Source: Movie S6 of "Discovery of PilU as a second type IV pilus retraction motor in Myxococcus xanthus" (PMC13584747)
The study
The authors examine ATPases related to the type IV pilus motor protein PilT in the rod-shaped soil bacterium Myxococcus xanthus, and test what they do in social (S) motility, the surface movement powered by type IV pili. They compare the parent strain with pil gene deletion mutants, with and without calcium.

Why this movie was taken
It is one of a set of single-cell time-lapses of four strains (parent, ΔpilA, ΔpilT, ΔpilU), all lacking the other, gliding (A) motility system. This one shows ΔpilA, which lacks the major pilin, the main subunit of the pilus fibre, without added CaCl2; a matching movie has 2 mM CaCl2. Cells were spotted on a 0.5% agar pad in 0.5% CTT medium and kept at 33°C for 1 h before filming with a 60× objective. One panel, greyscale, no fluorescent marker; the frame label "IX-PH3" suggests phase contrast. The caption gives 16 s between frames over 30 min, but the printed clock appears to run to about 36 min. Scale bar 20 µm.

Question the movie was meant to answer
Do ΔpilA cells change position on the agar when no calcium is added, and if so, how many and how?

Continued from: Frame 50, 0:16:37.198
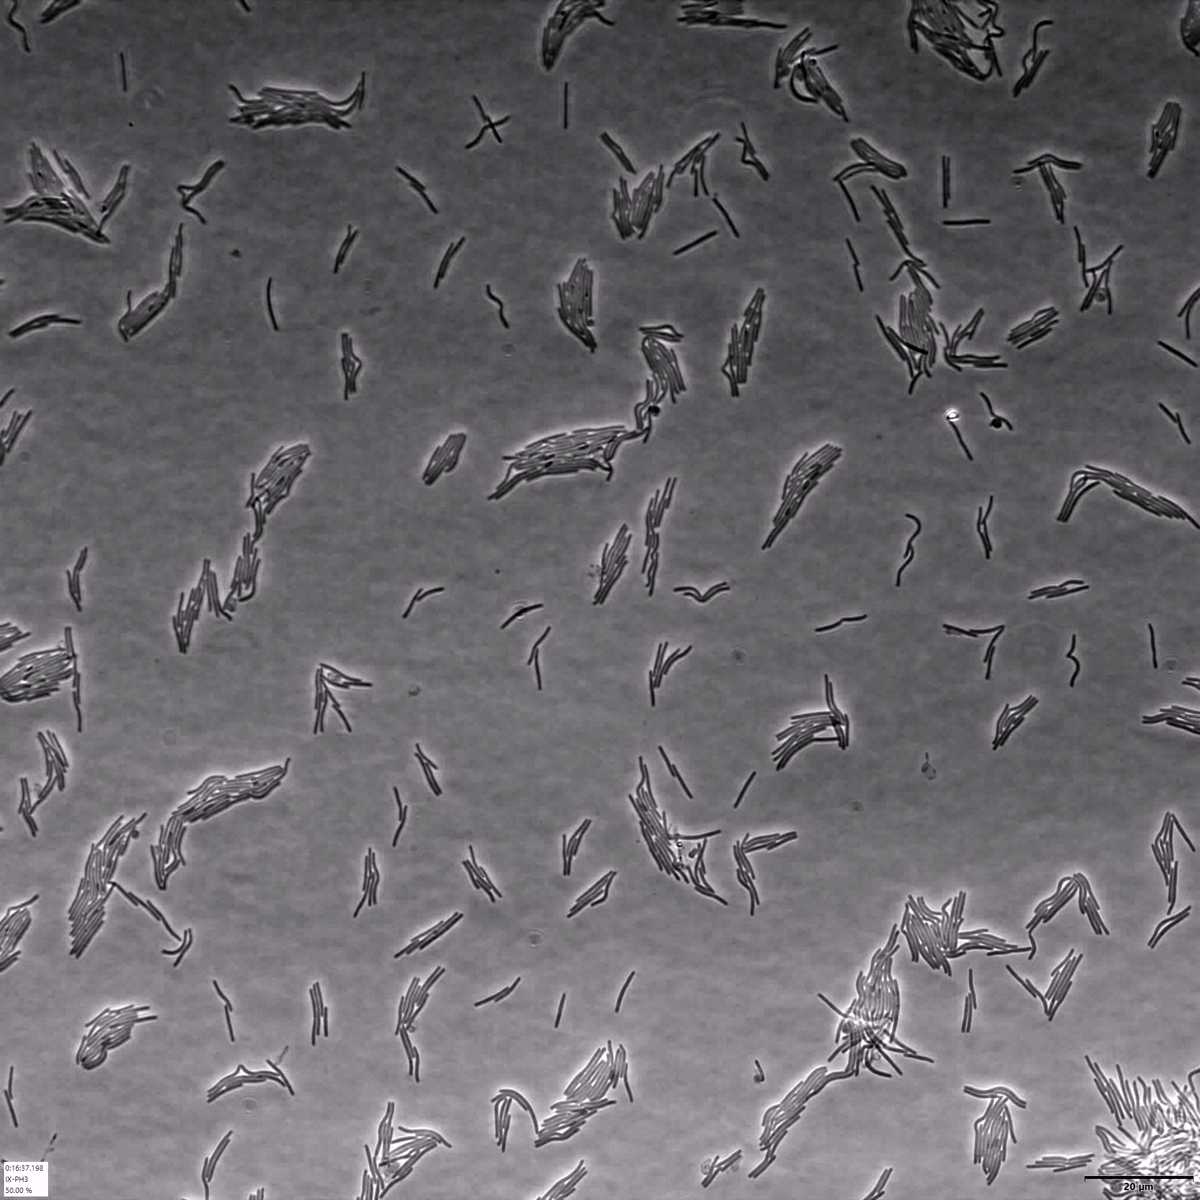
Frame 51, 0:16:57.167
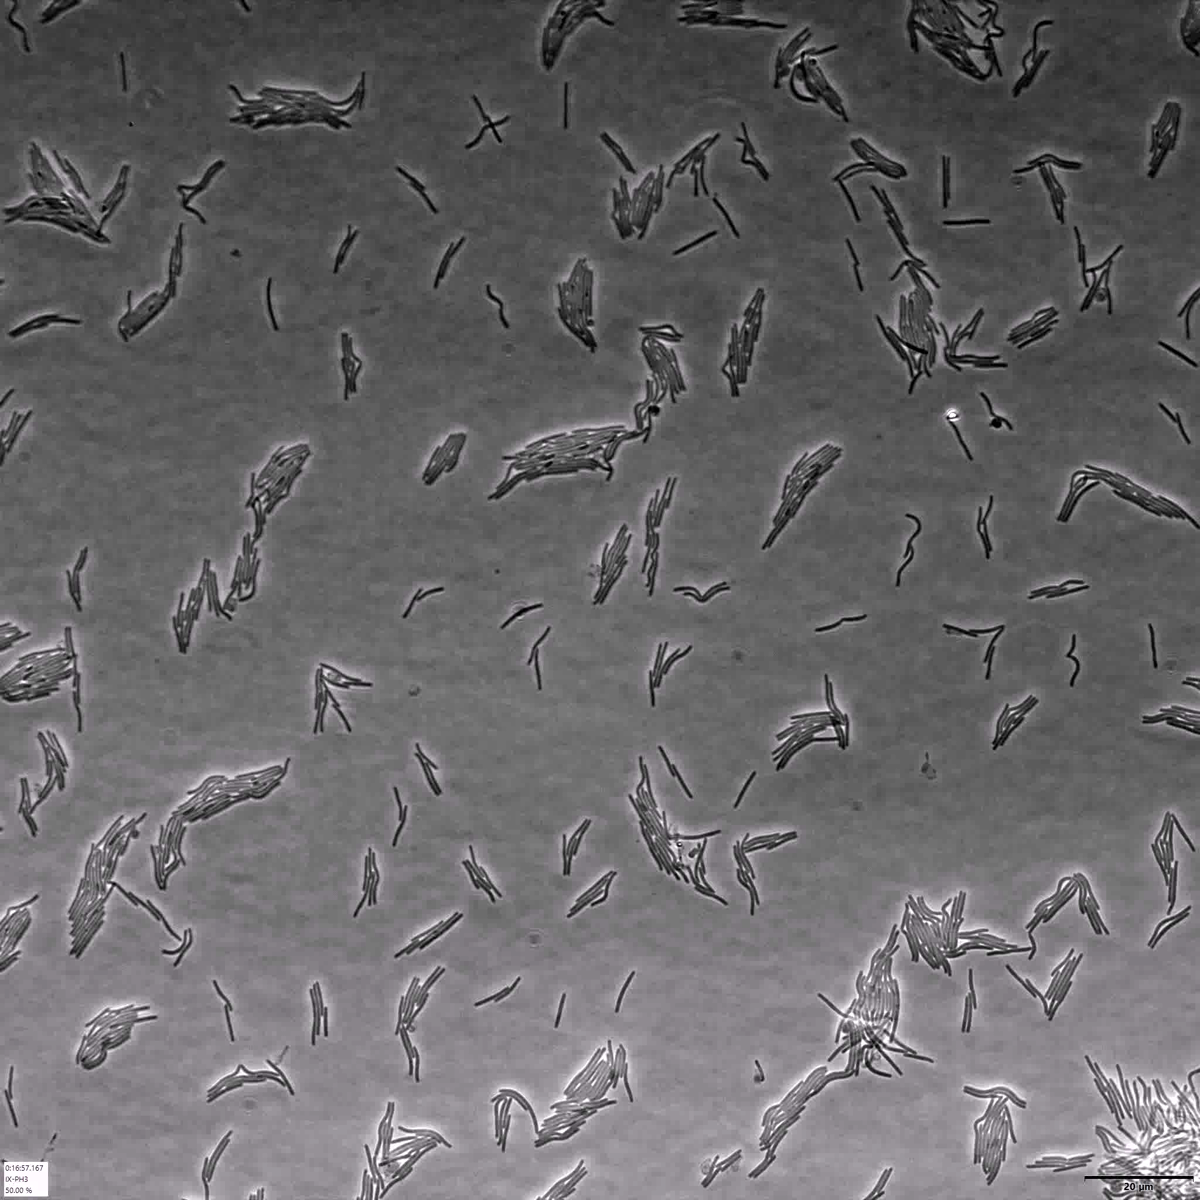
The ΔpilA cells do not visibly move over these 20 s. Lone rods, hinged chains, raft edges and the splayed cells where rods cross keep their positions, bends and contacts.

So short an interval adds little to the limit on slow travel, but it is a useful check for sudden movement. In other work, pilus-driven cells can advance in jerks as individual fibres retract or let go, and retraction can pull at about a micrometre per second. Here no rod has been tugged, swivelled or snapped out of a bend, as expected if there is no fibre to take up tension. A brief tug that relaxed between frames, or one smaller than about a cell width, could still be missed.

The bright-ended and knobbed rods are also unchanged.

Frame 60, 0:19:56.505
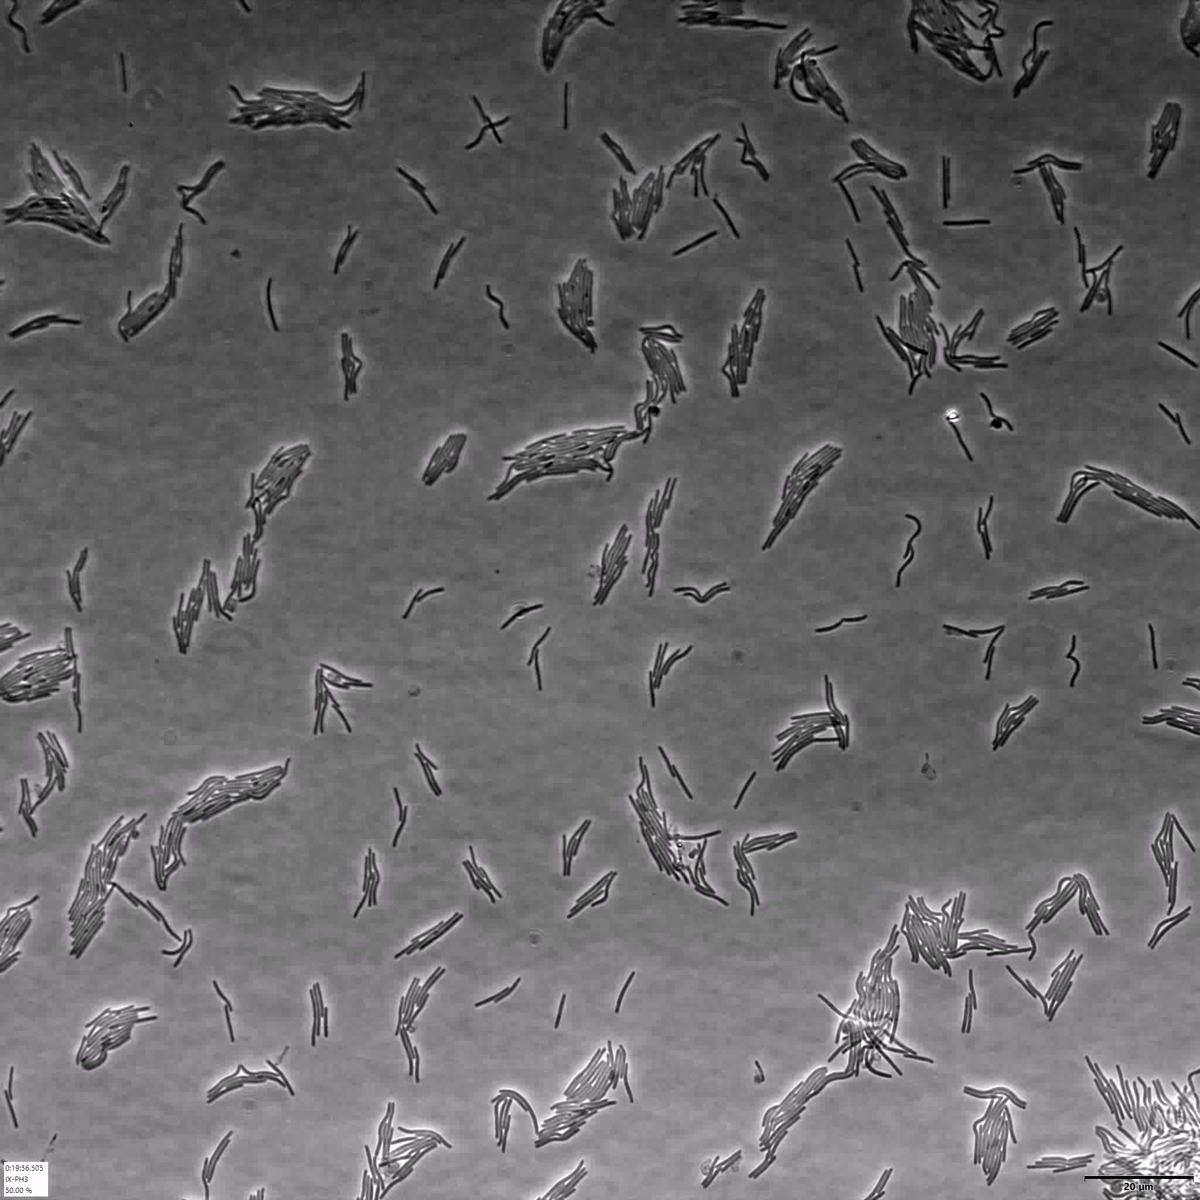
The ΔpilA cells remain in place for another three minutes. Lone rods, the thin chain bridging out from a raft, and raft edges stay where they were, and no cell joins or leaves a group. The count of clearly resolved cells seen to travel therefore stays at zero at 20 minutes, although individual rods in the crowded corner clump cannot be followed well enough to include.

A likely division is now visible. At about 18:40–19:20, one long cell in a small side-by-side pair, which had been bending, comes apart near its middle: the two halves slip sideways by about a cell width, leaving a gap beside the joint. Its outer ends hardly shift. So these cells are alive and elongating while they fail to travel, which makes general ill health a poor explanation for the lost motility.

The record now exceeds the usual interval between reversals in motile cells. The polarity switch that chooses the leading pole may still be cycling inside these rods, but without a pilus fibre, or the gliding system, it would have no visible output. Phase contrast cannot test this. The bright-ended and knobbed rods show no clear change.

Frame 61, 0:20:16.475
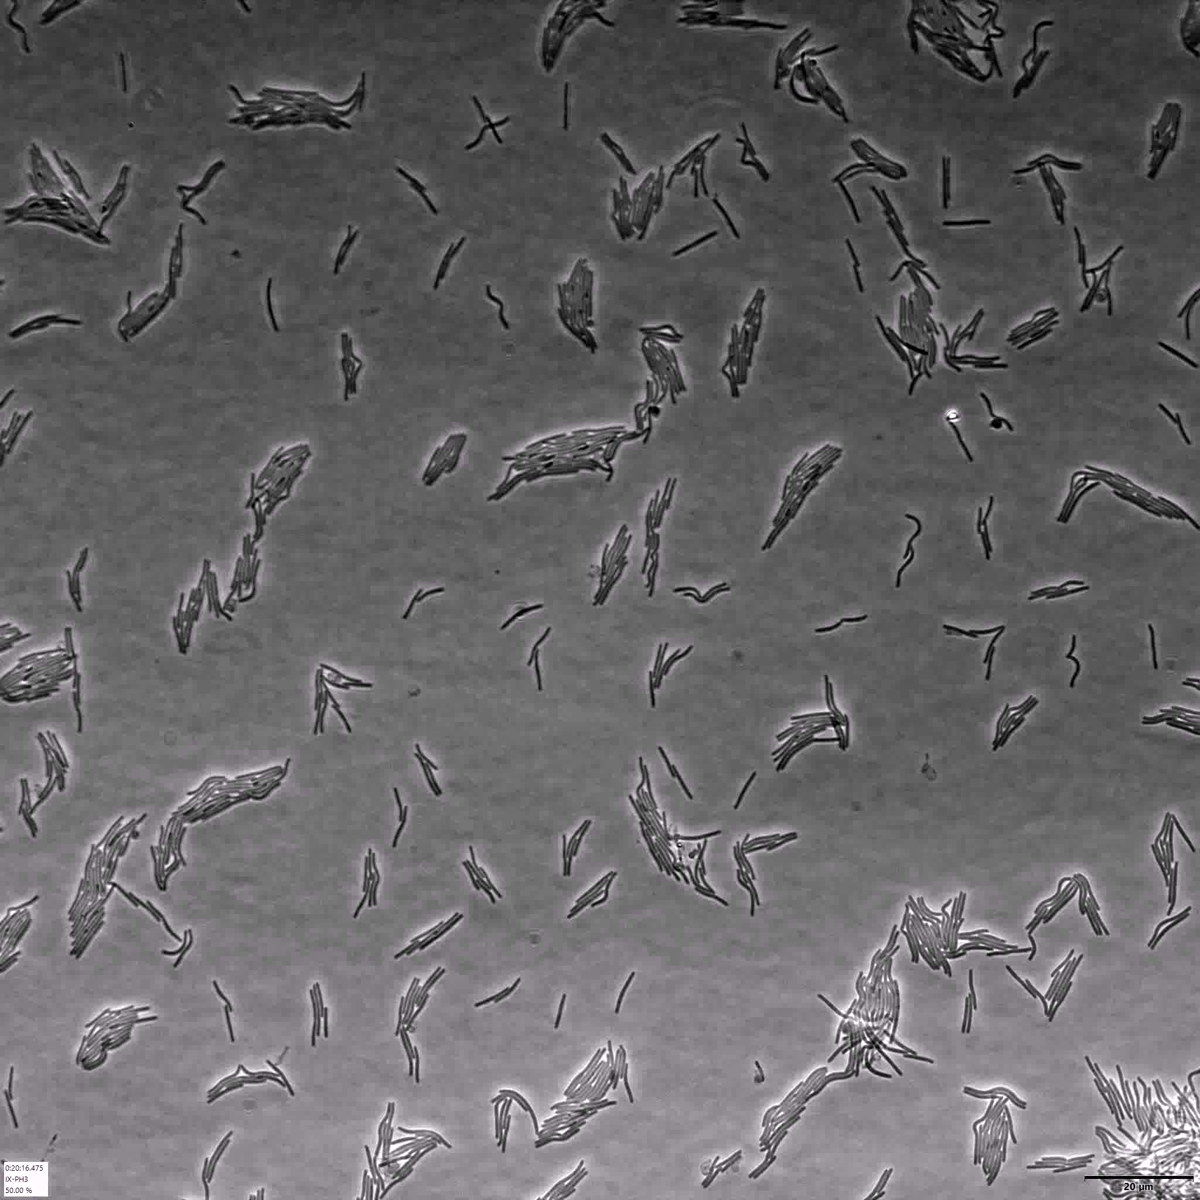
The ΔpilA cells show no visible movement over these 20 s. Lone rods, end-to-end pairs and small side-by-side groups keep their positions, the angles at their joints and the gaps between them, so the count of clearly resolved travelling cells remains zero.

The open joints in bent pairs and chains are informative because a pull on one free end should swing that cell about its contact with its neighbour. None swings, which again fits cells without a retractable fibre, although adhesion to the agar could hide a weak force. There is also no shared drift of loose rods, so liquid flow or drying of the pad is not visibly carrying cells. This leaves a quiet baseline against which any displacement in the matching calcium movie could be judged; this movie cannot say whether calcium changes anything.

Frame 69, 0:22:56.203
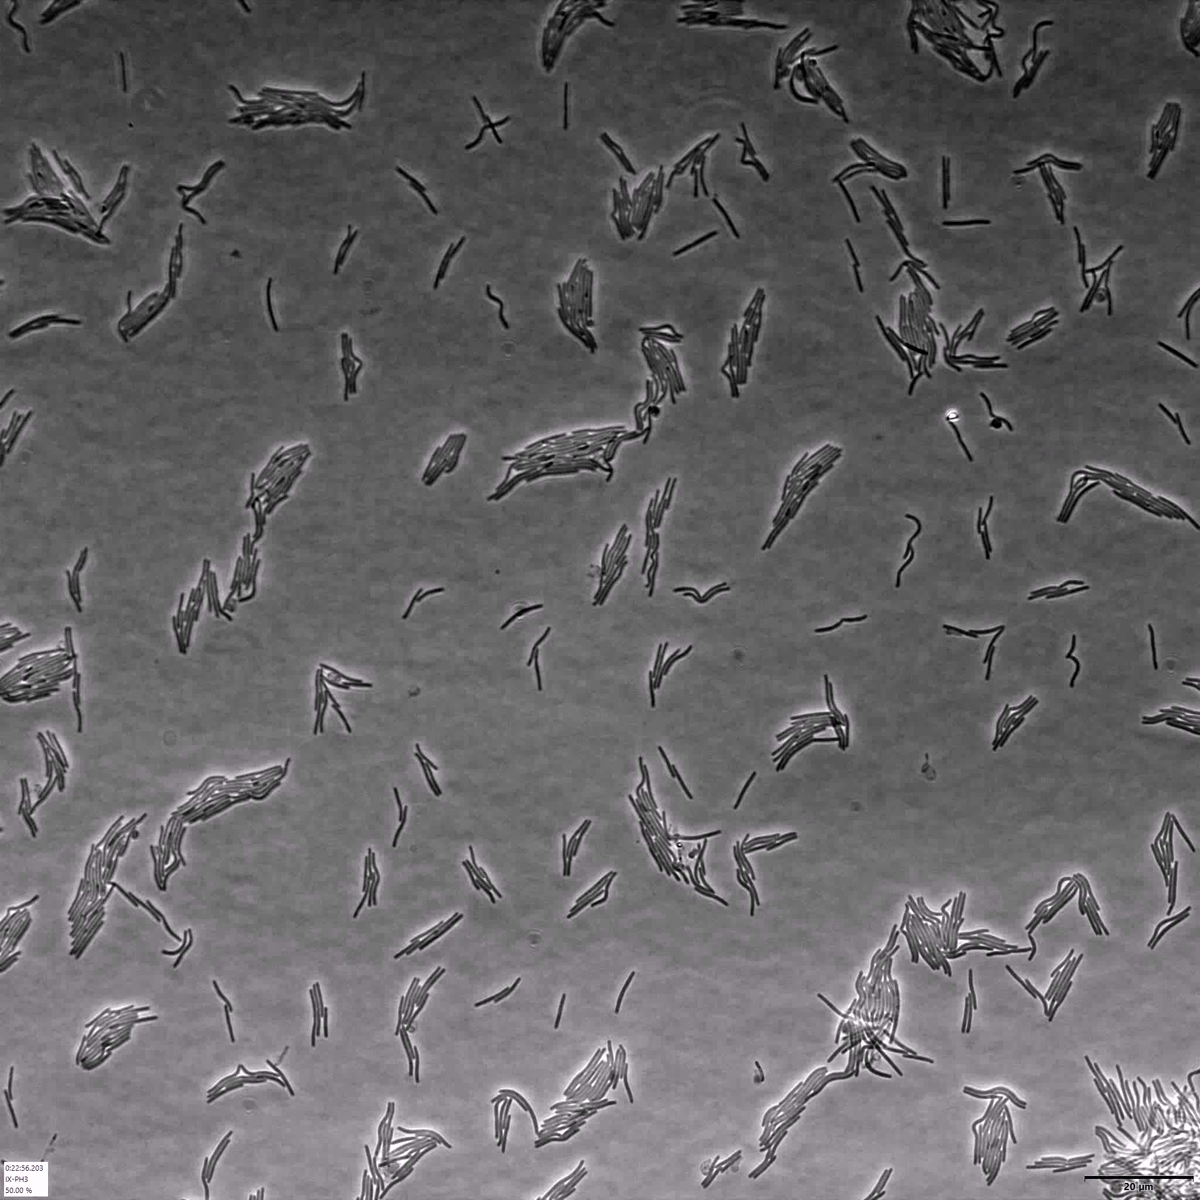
The ΔpilA cells still do not travel over these 2 min 40 s, but three rafts visibly rearrange at their edges. At about 21:20–22:20, a bowed edge cell in each breaks into two offset halves, and the outline changes from a smooth bulge to a sharp notch within a frame or two. The bulges had been deepening beforehand, so the likely sequence is growth between fixed ends, bending, then separation of the sisters, which lets the stored bend spring back. Each step is roughly a cell width to 1 µm, happens once and stops, so it should not be counted as motility. A pilus-driven cell would keep going.

The thin chain bridging out from a raft remains a useful test because its hooked outer end has few neighbours to hold it. A pull by any of its cells should straighten or swing that end, yet it stays in place. This again fits cells with no fibre to retract.

Growth can therefore be seen here, less as longer rafts than as bends and partings at their margins. The count of clearly resolved cells moving across the agar stays at zero.

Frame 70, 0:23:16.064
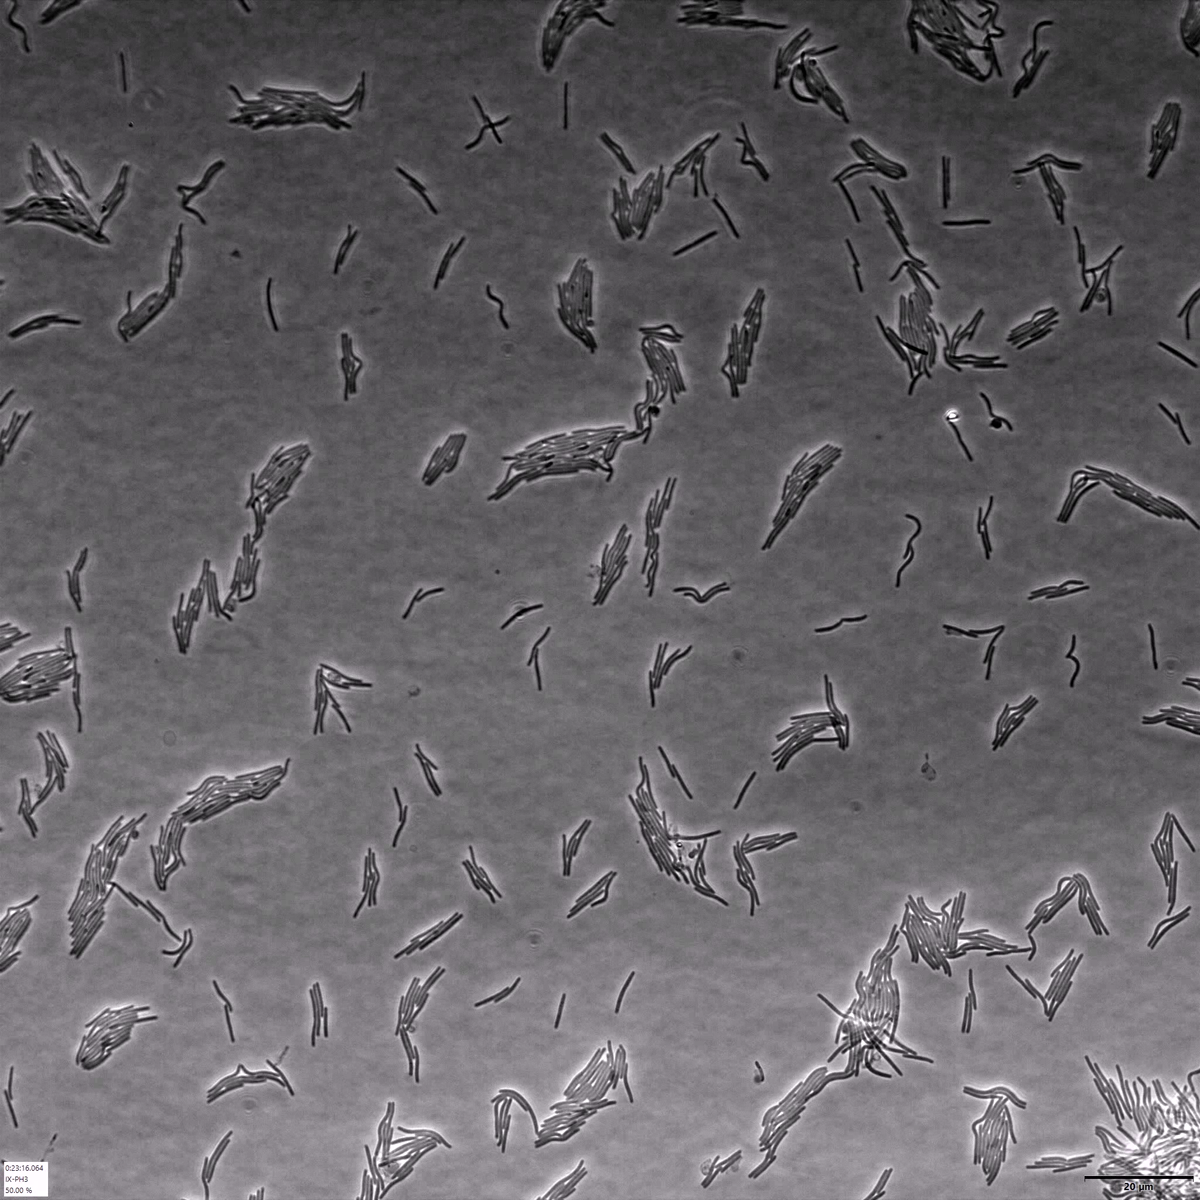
The ΔpilA cells do not visibly move over these 20 s. Lone rods, hinged pairs, raft edges and the rods splayed across one another at the raft junction keep their positions and crossings, so the count of clearly resolved travelling cells stays at zero. At typical S-motility speeds a cell might advance only a fraction of a micrometre to about a micrometre in this time, so the interval mainly argues against sudden jerks.

The crossing rods add something, because those on top of other cells probably touch the agar less and should be easier to shift, yet none slides or swivels. Contact with the cells beneath could still hold them.

Adhesion alone would probably not hide working pili: a single retracting pilus can pull with well over 100 pN (PMC3724824), which should have moved at least some cells.

